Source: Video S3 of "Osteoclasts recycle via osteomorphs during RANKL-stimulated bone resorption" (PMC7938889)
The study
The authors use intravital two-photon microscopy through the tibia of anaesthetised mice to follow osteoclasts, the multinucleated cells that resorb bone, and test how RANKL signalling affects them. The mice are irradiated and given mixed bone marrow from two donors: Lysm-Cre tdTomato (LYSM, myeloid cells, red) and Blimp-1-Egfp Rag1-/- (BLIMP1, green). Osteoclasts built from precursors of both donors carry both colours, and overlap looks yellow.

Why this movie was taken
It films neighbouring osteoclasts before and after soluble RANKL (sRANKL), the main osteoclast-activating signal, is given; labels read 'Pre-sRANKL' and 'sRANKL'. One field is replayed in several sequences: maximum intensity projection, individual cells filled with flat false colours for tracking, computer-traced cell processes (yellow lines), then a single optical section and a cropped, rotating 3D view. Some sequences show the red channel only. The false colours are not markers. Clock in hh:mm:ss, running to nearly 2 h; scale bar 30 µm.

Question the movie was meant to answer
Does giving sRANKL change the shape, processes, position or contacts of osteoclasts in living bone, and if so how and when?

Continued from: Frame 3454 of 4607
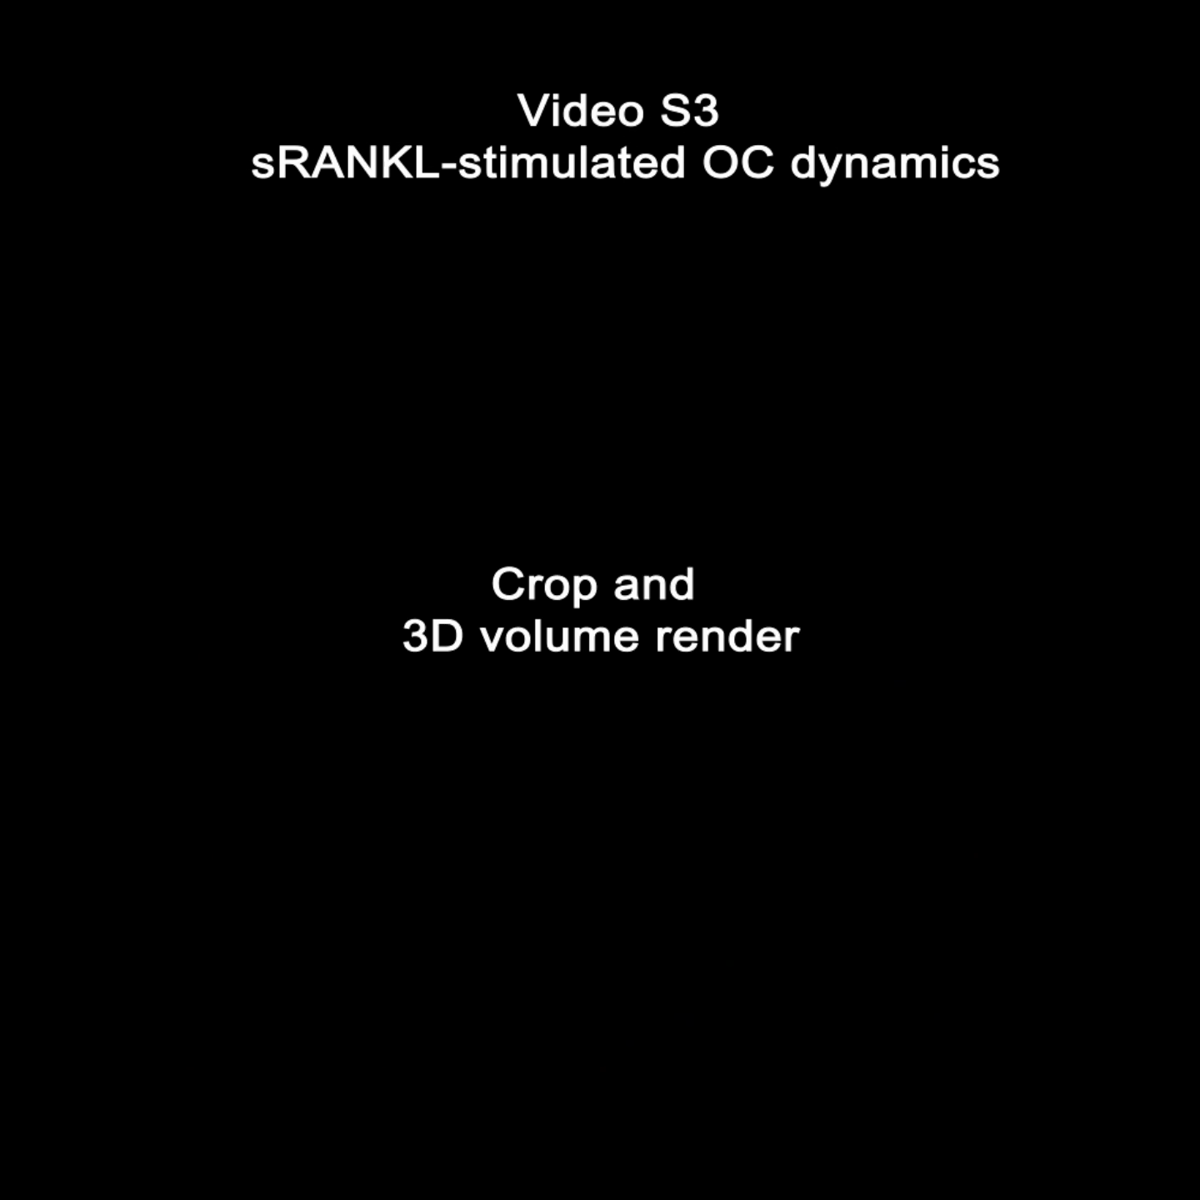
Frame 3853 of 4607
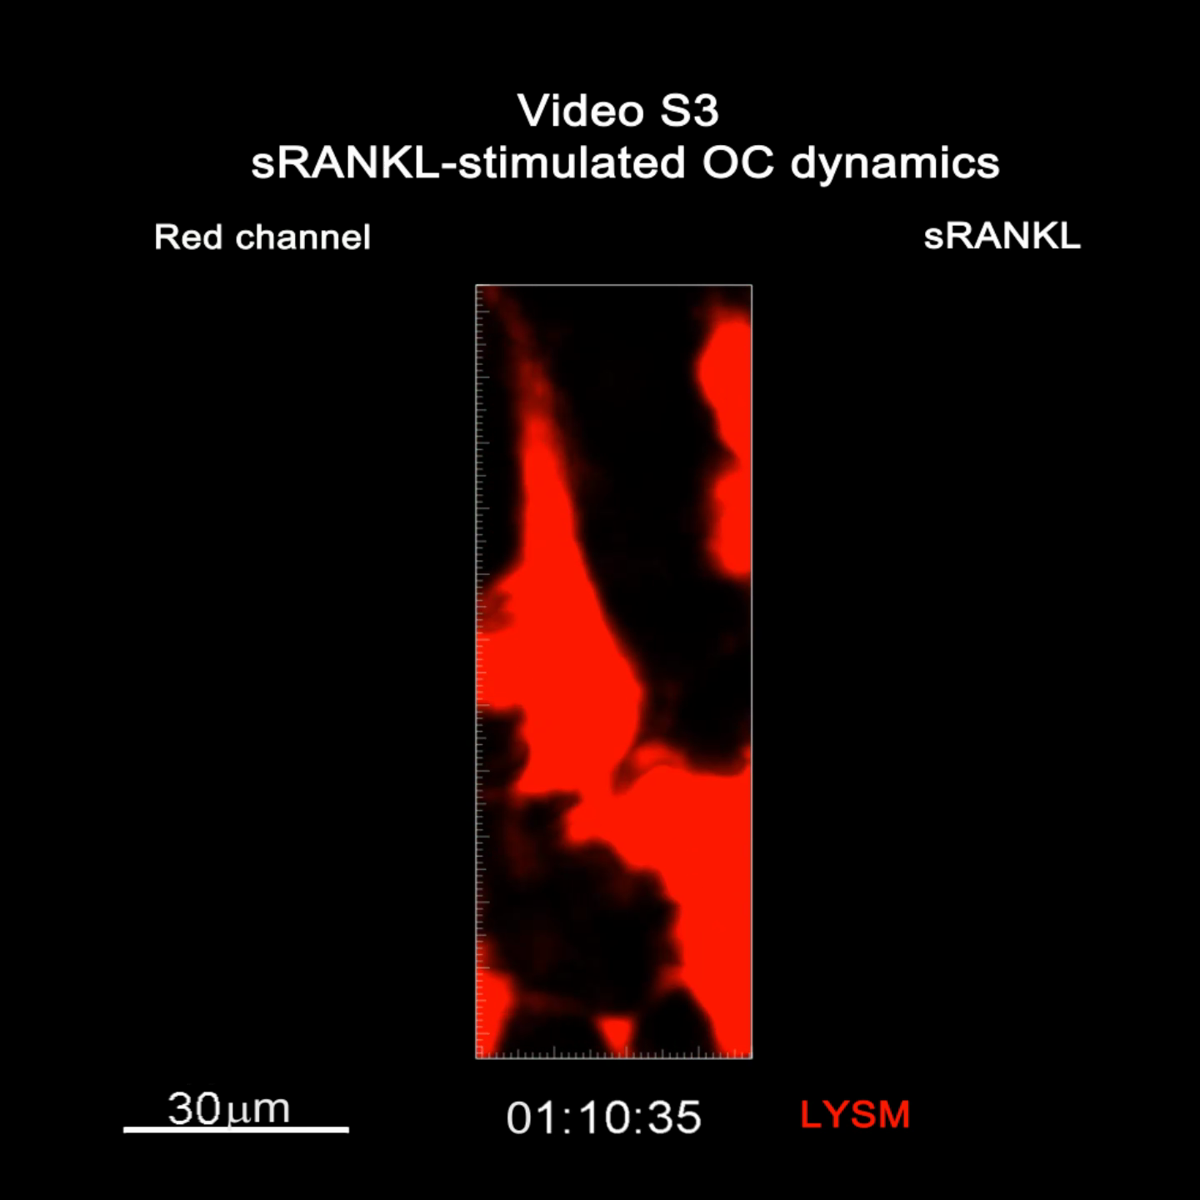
Over the first 70 minutes, the osteoclasts change from several bodies linked by fine processes into a chain with fewer processes and broader contacts. The compact and elongated cells, linked by LYSM signal at time zero, are apart at 33:44, where the latter's upper end is blunt. By 1:10 they form one taper, consistent with the compact cell being incorporated. The junction with the right-hand cell keeps a neck only about 5 µm wide beside a fold, so it still fits close contact or partial fusion.

Contact with the left-hand cell goes the other way: strands reaching it at time zero weaken by 33:44, and a wide gap remains by 1:10. Actin-driven withdrawal and membrane reuse probably contribute.

At time zero, BLIMP1 clearly overlaps LYSM in the right-hand cell, so mixed donor content there predates sRANKL. In the elongated cell the overlap is only faint, because its upper specks belong to a band that also crosses LYSM-negative marrow; in the compact cell it is not clear. The label in this replay already reads sRANKL at 4:51, whereas the full-field replays change near 41–42 minutes, so it is probably a labelling slip and the onset stays near 41 minutes.

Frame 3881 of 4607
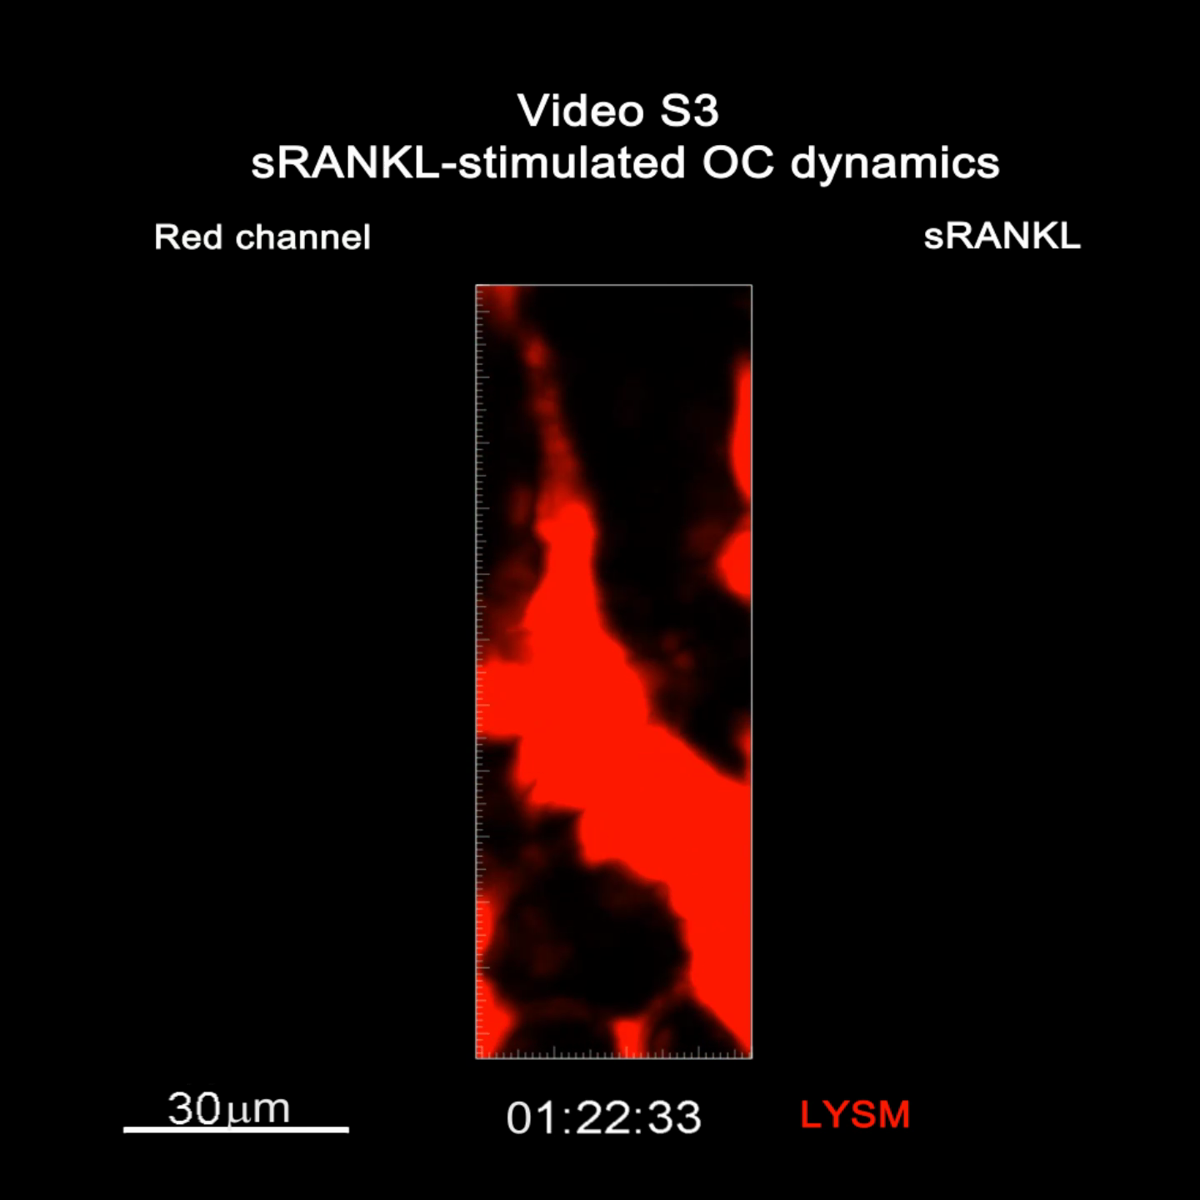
The right-hand osteoclast and the elongated–compact pair show a broad junction, about 16 µm wide, by 1:14, where a neck beside a fold stood at 1:10. The fold is gone and the breadth holds through 1:22. The change falls at one step near 1:12, when cells across the field shift together by about 3 µm, and the unconnected myeloid cell at upper right also changes outline. A different depth or tissue position could therefore have revealed a junction that was already broad, and its persistence for eight minutes does not exclude this. LYSM alone cannot tell wide membrane contact from an opening fusion pore, because both cells already carry tdTomato.

The opposite end thins more convincingly. The pair's strongly LYSM-positive taper shortens by about 10 µm, mostly by 1:18, and its left shoulder narrows; part of this continues gradually after the step, while the field is still, probably as actin retraction draws cytoplasm toward the body. A dim strand still marks its former path, so some of the loss I described near 1:22 was probably a thinning process dropping below detection, not complete withdrawal.

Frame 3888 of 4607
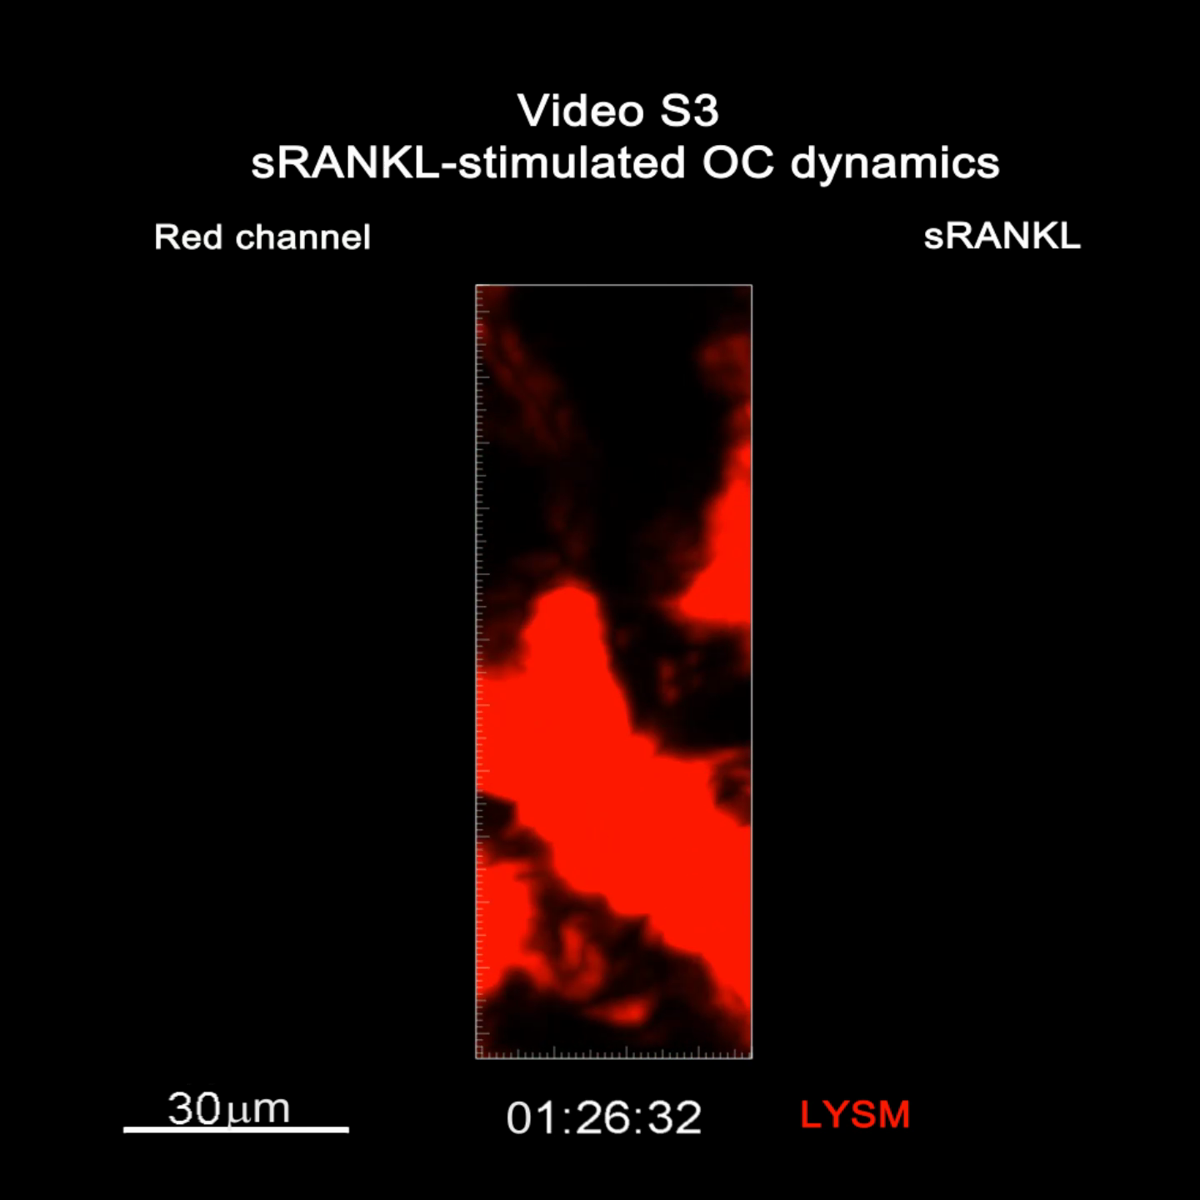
The joined osteoclasts keep their broad junction through 1:26, while most other changes here come as one step after 1:22 and then hold still. The oblique LYSM-positive body where the elongated–compact pair meets the right-hand cell widens from about 16 to 20 µm, and its lower notch is smoothed away. A junction that survives a step this large is more likely to be thick, although LYSM cannot show shared cytoplasm.

The pair's taper drops by about 10 µm and its dim strand nearly disappears. At the same moment the unconnected upper-right myeloid cell enlarges and becomes one outline, and the rounded dark spaces below the chain give way to LYSM-positive fragments. A lasting change in depth or tissue position explains this better than coordinated motility, so I give less weight to thinning alone for this late loss.

The left-hand cell's edge now lies about 5 µm from the chain, with fragments between. That leaves it well placed for later contact, but its apparent approach probably reflects the same shift.

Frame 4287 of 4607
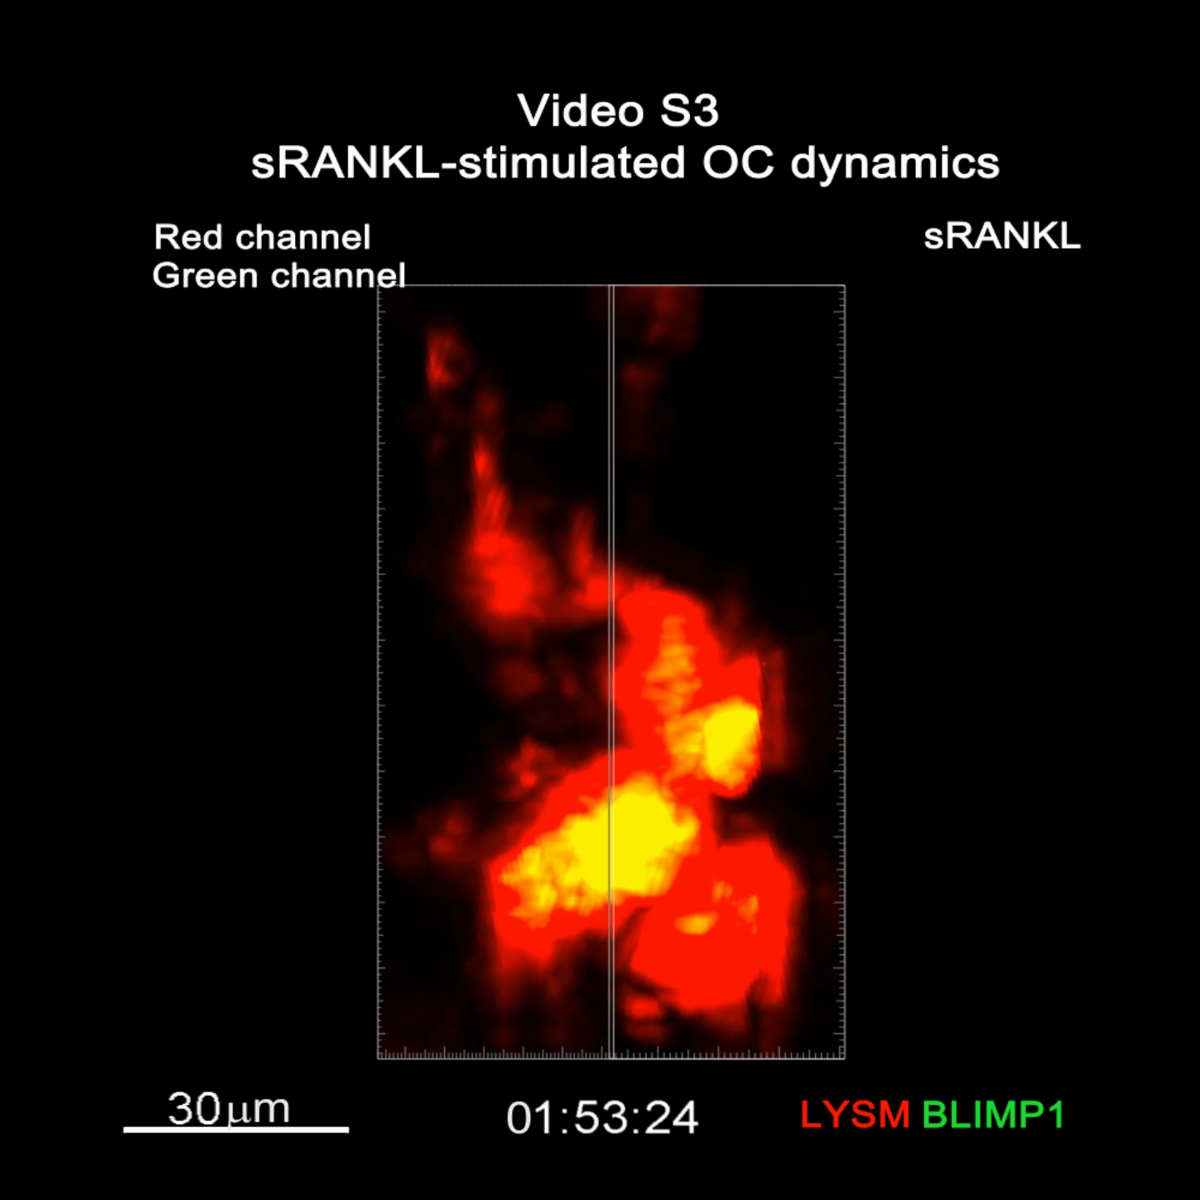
By 1:53 the osteoclasts form a joined, three-dimensional cluster. The clock then stops, so later shape changes come only from rotating this volume. LYSM signal still links the elongated–compact pair to the right-hand cell when seen from the opposite face, which argues against chance overlap in one projection. The left-hand cell, separated by a few micrometres at 1:26, also stays against the right-hand cell as the view turns; the dark gap beside it lies between it and the pair.

BLIMP1-positive cores remain enclosed by LYSM as the view turns, supporting mixed donor content inside individual bodies. Only the near end of the left-hand cell falls inside this crop, with small BLIMP1 patches; the large core seen in the single section lies beyond the cut edge. Freely diffusing EGFP should spread through a wide cytoplasmic opening, yet no clear BLIMP1 crosses the pair's junction. This favours close contact, recent fusion or a restricted bridge, although display threshold could hide dim signal.

The edge-on cleft may be a rendering effect, so it is not evidence of a membrane.

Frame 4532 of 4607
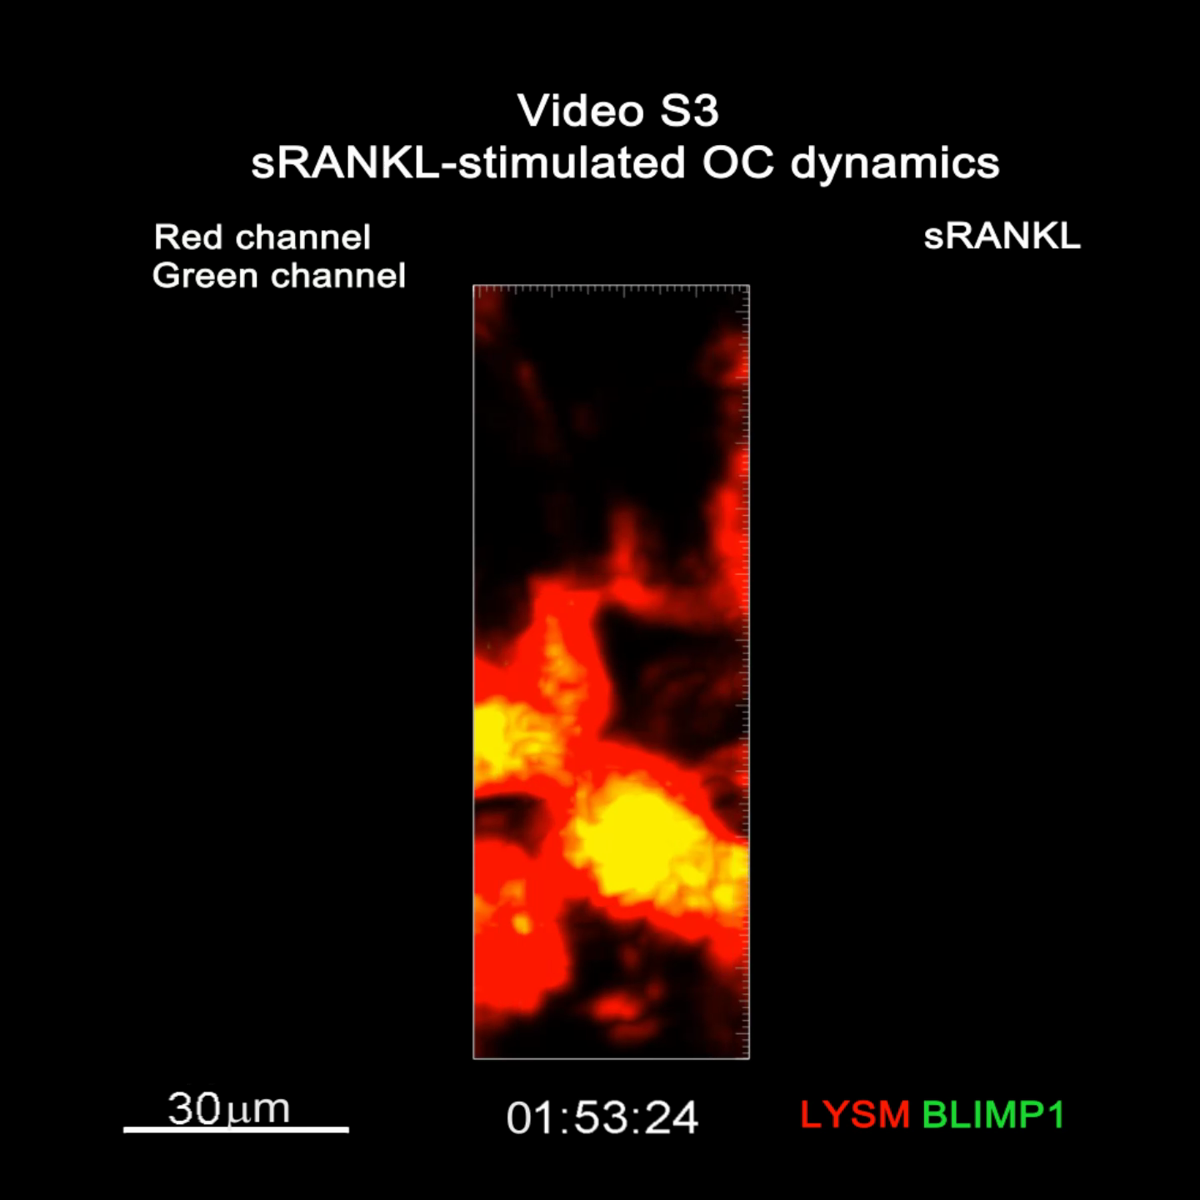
The osteoclasts do not change here. The clock stays at 1:53:24 while the volume turns, so the new information is how these cells connect in three dimensions.

LYSM signal links the elongated–compact pair to the right-hand cell from both faces. Back on the original face, it also forms a bridge roughly 10 µm wide from the right-hand cell to the left-hand cell, while a gap remains between the left-hand cell and the pair. The right-hand cell is therefore the hub joining both.

The pair's BLIMP1 signal extends, more weakly, from its core into the upper arm, consistent with continuous cytoplasm there. It stops a few micrometres short of the right-hand cell's core. The two cores almost meet edge-on, but depth resolution is poor in that direction. Intimate contact is therefore well supported, while complete fusion of the three bodies is not.

A dimmer LYSM-positive strand also runs from the pair's upper end to the separate myeloid cell, suggesting that contact continues through fine processes too.

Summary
Osteoclasts form by fusion of myeloid precursors and sit on bone, where RANKL signalling supports their activity and is known to act on actin. Here four LYSM-positive cells kept their bodies roughly in place while remodelling their processes. Before sRANKL (0 to about 41 min), contacts came and went without net arm loss: traced ends were 16 at the start and 17 at 38 min. The elongated cell lost its link to the compact cell by about 6 min and firmed its contact with the right-hand cell by about 5 min.

In the sRANKL period, the elongated and compact cells were in contact by 46:42 and had merged into one taper by about 65 min. Over 46–72 min the LYSM outline shrank steadily, about 4 µm per minute against 0.5 before, and traced ends fell to ten by 1:26. The left-hand cell touched the right-hand cell around 1:37 and stayed joined from about 1:41. At 1:53, rotation showed three connected bodies, with the right-hand cell as hub. Actin turnover probably drove these changes. Complete fusion is unproven.

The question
Probably yes for shape and processes, less surely for fusion. After sRANKL the cells retracted processes and made broader, lasting contacts, with little body movement. Gradual retraction and the first merging are visible by about 15 minutes into treatment (between frames 2194 and 2355); the left-hand join follows about an hour in (frame 2607). Frames 1361 and 2887 give the baseline, and frame 4532 the connected end state. In the same study's separate untreated recording, an osteoclast kept its five traced arms for 1 h 41 min.

Limits remain. This is one treated field. The whole field jumps near 40, 46, 72 and 84 min, and much of the apparent first contact, the broadening with the right-hand cell and the loss of the upper taper falls on those jumps. Fills and traces disagree about which cells fused. One cropped replay reads sRANKL from 4:51, probably a labelling slip, since the full-field replays agree on about 41–42 min.

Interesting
1. BLIMP1 stays in separate patches within connected LYSM-positive bodies. This could mean close contact, a restricted bridge or recent fusion. I am fairly sure of the pattern but not its cause, since display threshold matters. Photobleaching or photoactivation on one side of a junction would test cytoplasmic sharing.

2. The left-hand cell joins along its body edge, after a trial contact and without steady convergence of the traced tips. In culture, broad contact is the commonest route to osteoclast fusion (PMC7554939), so low, actin-driven spreading may serve here too. Confidence is moderate, because fine processes may be missed. Faster, deeper imaging with a membrane or actin reporter would show what leads.

3. Bright BLIMP1 is far more extensive at 1:53 than at time zero, about 480 against 90 µm², and the left-hand cell gains a large core where almost none showed before. Reporter expression may rise after RANKL, or the later images may reach a deeper part of the cells or use different display settings. Confidence in the cause is low. Following BLIMP1 through the whole recording at fixed depth and settings, beside an untreated field, would separate these.

